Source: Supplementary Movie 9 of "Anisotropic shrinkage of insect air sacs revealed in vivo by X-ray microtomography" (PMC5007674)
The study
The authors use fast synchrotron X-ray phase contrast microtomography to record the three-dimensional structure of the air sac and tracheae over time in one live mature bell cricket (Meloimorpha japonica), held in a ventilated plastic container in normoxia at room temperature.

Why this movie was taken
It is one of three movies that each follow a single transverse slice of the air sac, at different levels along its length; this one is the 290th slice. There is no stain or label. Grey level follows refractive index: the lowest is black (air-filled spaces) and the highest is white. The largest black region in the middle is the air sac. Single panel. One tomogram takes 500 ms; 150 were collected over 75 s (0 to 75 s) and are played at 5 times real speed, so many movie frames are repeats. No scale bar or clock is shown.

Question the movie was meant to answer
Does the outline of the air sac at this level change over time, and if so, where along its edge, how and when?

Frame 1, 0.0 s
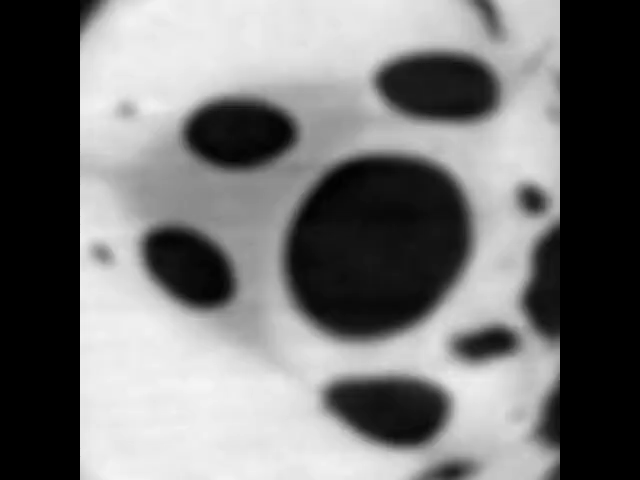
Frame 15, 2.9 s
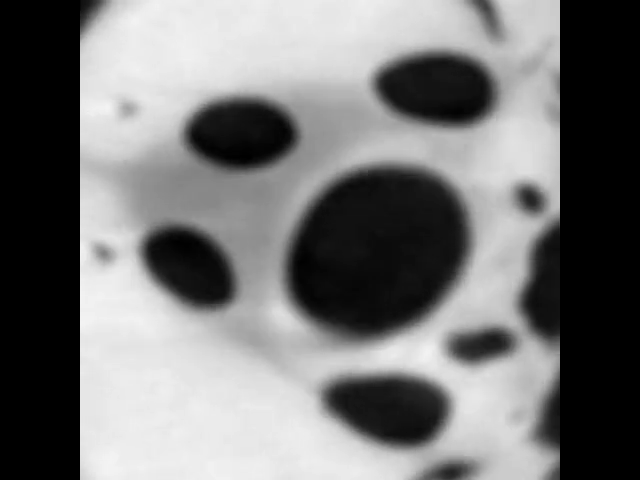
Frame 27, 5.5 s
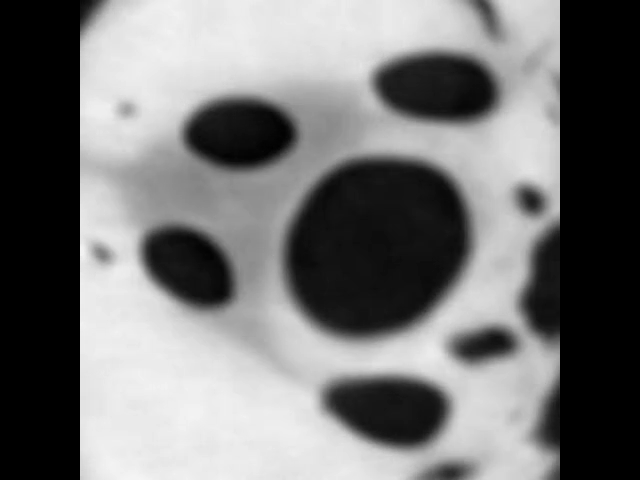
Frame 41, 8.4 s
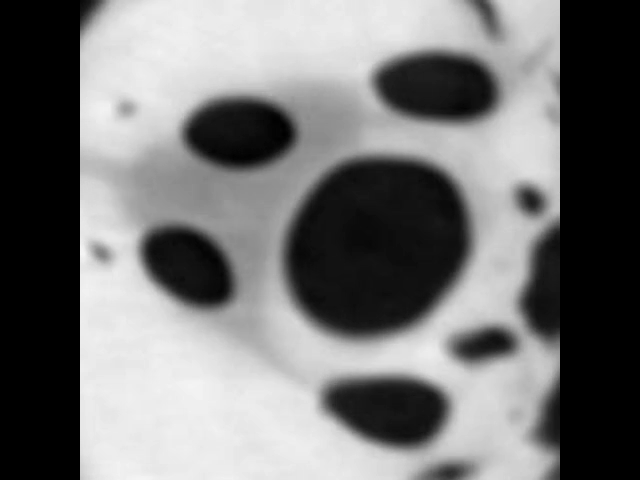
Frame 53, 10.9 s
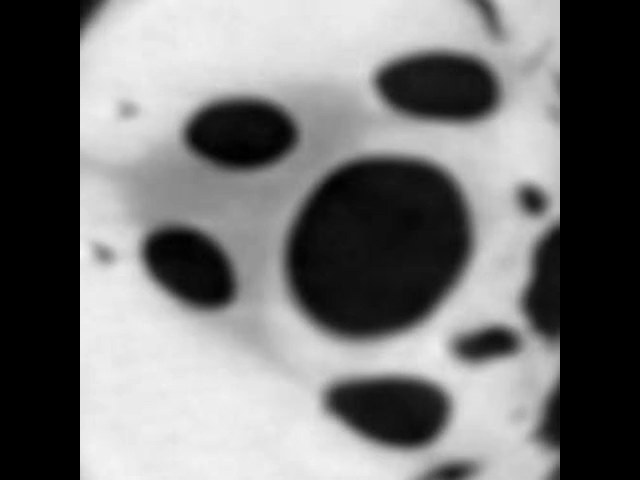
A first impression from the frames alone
Each stroke begins by displacing the sac, with one wall bowing outward, not by even compression. Seen: before or as the tube-facing wall moves in, the opposite wall bows outward. The section becomes oval with little area loss, and most other tubes barely move. Established: uniform external pressure should not push a compliant wall outward. Inference: a local push (muscle, gut or crop movement, dorsal vessel), air shunted from another level of the sac, or tissue sliding along the body axis starts the stroke. The driver may therefore not be a ventilatory squeeze at all.

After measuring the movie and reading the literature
Cricket gas sac is shoved before squeezed
In one live cricket, all seven pulses near the front end of an air-filled sac included a moment when one wall bulged outward by about 20-30 micrometres while the opposite wall moved in and the area hardly changed; what pushes it, perhaps a contracting gas-filled gut or a neighbouring muscle, was not tested.

The cause of the motion could not be tested: there is no volume data, pressure record, traced gut or second animal. What follows is one cricket, one recording, seven pulses.

I reduced the movie to its 150 real tomograms and followed the lumen outline at 72 angles. In 7 of 7 pulses the lower-left wall at slice 290 bows out by 5.8-9.4 px (quiet sd 0.70) while the opposite wall moves in by 1.7-5.7 px (quiet sd 0.33), with area within 1.4 % of baseline. Uniform shrinkage explains at most 3 % of the wall motion at that moment; shift plus ovalisation explains 80-95 %. The first reader's 'before or as' holds, but a strict lead of the bow holds in only 4 of 7. Two neighbouring tubes move with the sac in every pulse; three trunks barely move.

Area loss comes afterwards and unevenly: 5-7 % in pulses 1, 3 and 5, 3.6 % in pulse 6, about 1 % in 2 and 4; pulse 7 is cut off. A later squeeze is therefore real in some pulses.

Slice 180 shows opposed motions in 7 of 7 pulses. Slice 110 dips inward in 7 of 7, with a clear bulge in 4 of 7. One slice 110 wall dips 0.38 s before the bow in 7 of 7, so the bow is not the start for the whole sac; another slice 110 wall lags in 7 of 7. The order is not monotonic along the sac, and I do not claim a travelling wave. Axial sliding remains possible: the tip trace argues against it at one pulse only and is noisy.

The source paper (text, Figs 1-4 and supplement) already reports anisotropic compression. It describes slice 290 as shrinking and its block as cycling every 22.5 s. What is left as new is that this level changes shape at all seven pulses, 10.5-14 s apart, first or simultaneously outward on one side, so area alone misses the weak ones.

Two drivers are about equally likely: muscle or neighbouring tissue pushing an air sac, or the wall of a gas-filled gut. Anatomy suggests the latter: a single median blunt sac, tracheae over it, thick tissue at its apex, no other gut recognised in three slices. The pale rim is weak support, since it has no clear outer border. Locust foregut pumps air at molt (PMC3429060), but that is another insect and its rate is too variable to compare. Tracing the lumen in the full volume would decide.

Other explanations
1. Extrinsic muscle or neighbouring tissue pushing a true air sac (about 40 %, equal to the gut reading). For: two neighbouring tubes move with the sac in 7 of 7 pulses; trunk 1 loses volume at the pulses in Fig. 2b. Against: nothing decisive; the authors say muscle action was not resolved.
2. Air shunted from another level (contributory at most). For: slice 110 at 90 deg dips first, 7 of 7; slice 290 area exceeds +2 sd clearly in 3 of 7 (pulses 1, 3, 4). Against: the other 4 show no clear rise.
3. Even pressure squeeze at the bow (under 5 %). Against: uniform term 0-3 % in 7 of 7. A later squeeze is possible in pulses 1, 3, 5 and 6.
4. Axial sliding of a tapered tip (about 15 %). For: slice 290 is in the dome (Fig. 1d) and the rendered tip shifts up to about 3.5 px. Against: at 14 s the tip barely moves while the bow is +7.6 px, and slice 180 shows opposed motion in 7 of 7. The tip trace flickers by 1-4 px between frames, so this is one pulse of weak evidence, not an exclusion.
5. Motion artefact of tomography (under 5 % for the bow; it does limit sub-second ordering). Against: opposed walls are recorded at the same projection angle (geometric inference) and the bow recurs 7 of 7 times at 8-13 sd.
6. Heartbeat: unlikely at 10.5-14 s intervals (inference).

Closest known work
Nearest, opened: PMC5007674 (source). Same recording; anisotropic compression is theirs. Left as new: at slice 290 the outward bow at near-constant area in 7 of 7 pulses, so shape follows the 10.5-14 s pulses while area minima give 22.5 s; and the untested gut reading.
Opened in passages: PMC3429060. Locust foregut moves rhythmically and pumps air at early stages of the molt; 0.073 +/- 0.087 Hz in slow isolated-ganglion preparations. Same: slow rhythm, air handling. Differs: insect, no imaging, no gas-filled crop; the spread makes the rate match uninformative.
Abstract openings only, not opened: PMC11418177 (hawkmoth ventilation), PMC2672055 (grasshopper heart X-ray), PMC4356984 (gated 4D tomography of blowfly flight motor).

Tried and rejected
- 'Bow leads in about five of seven': narrowed to 4 of 7 under a stated 2 sd rule.
- Forward-travelling wave: dropped. Slice 110 at 20 deg lags the bow in 7 of 7, and a slice 290 wall precedes the slice 180 dips.
- Strong-weak alternation: dropped; pulse 6 is intermediate and pulse 7 incomplete.
- Optical flow over tissue: too noisy to map where motion starts, so the origin of the push was not found.
- A check printed nothing and was replaced by a check (output cut); a check supplies the rest.
- Area spike of +14 % at 47.5 s in slice 180: inferred segmentation merger, excluded.
- Whole-body drift: three trunks stay near noise.
- Seven literature searches found no gas-filled cricket crop or gut-driven sac motion; open papers only.

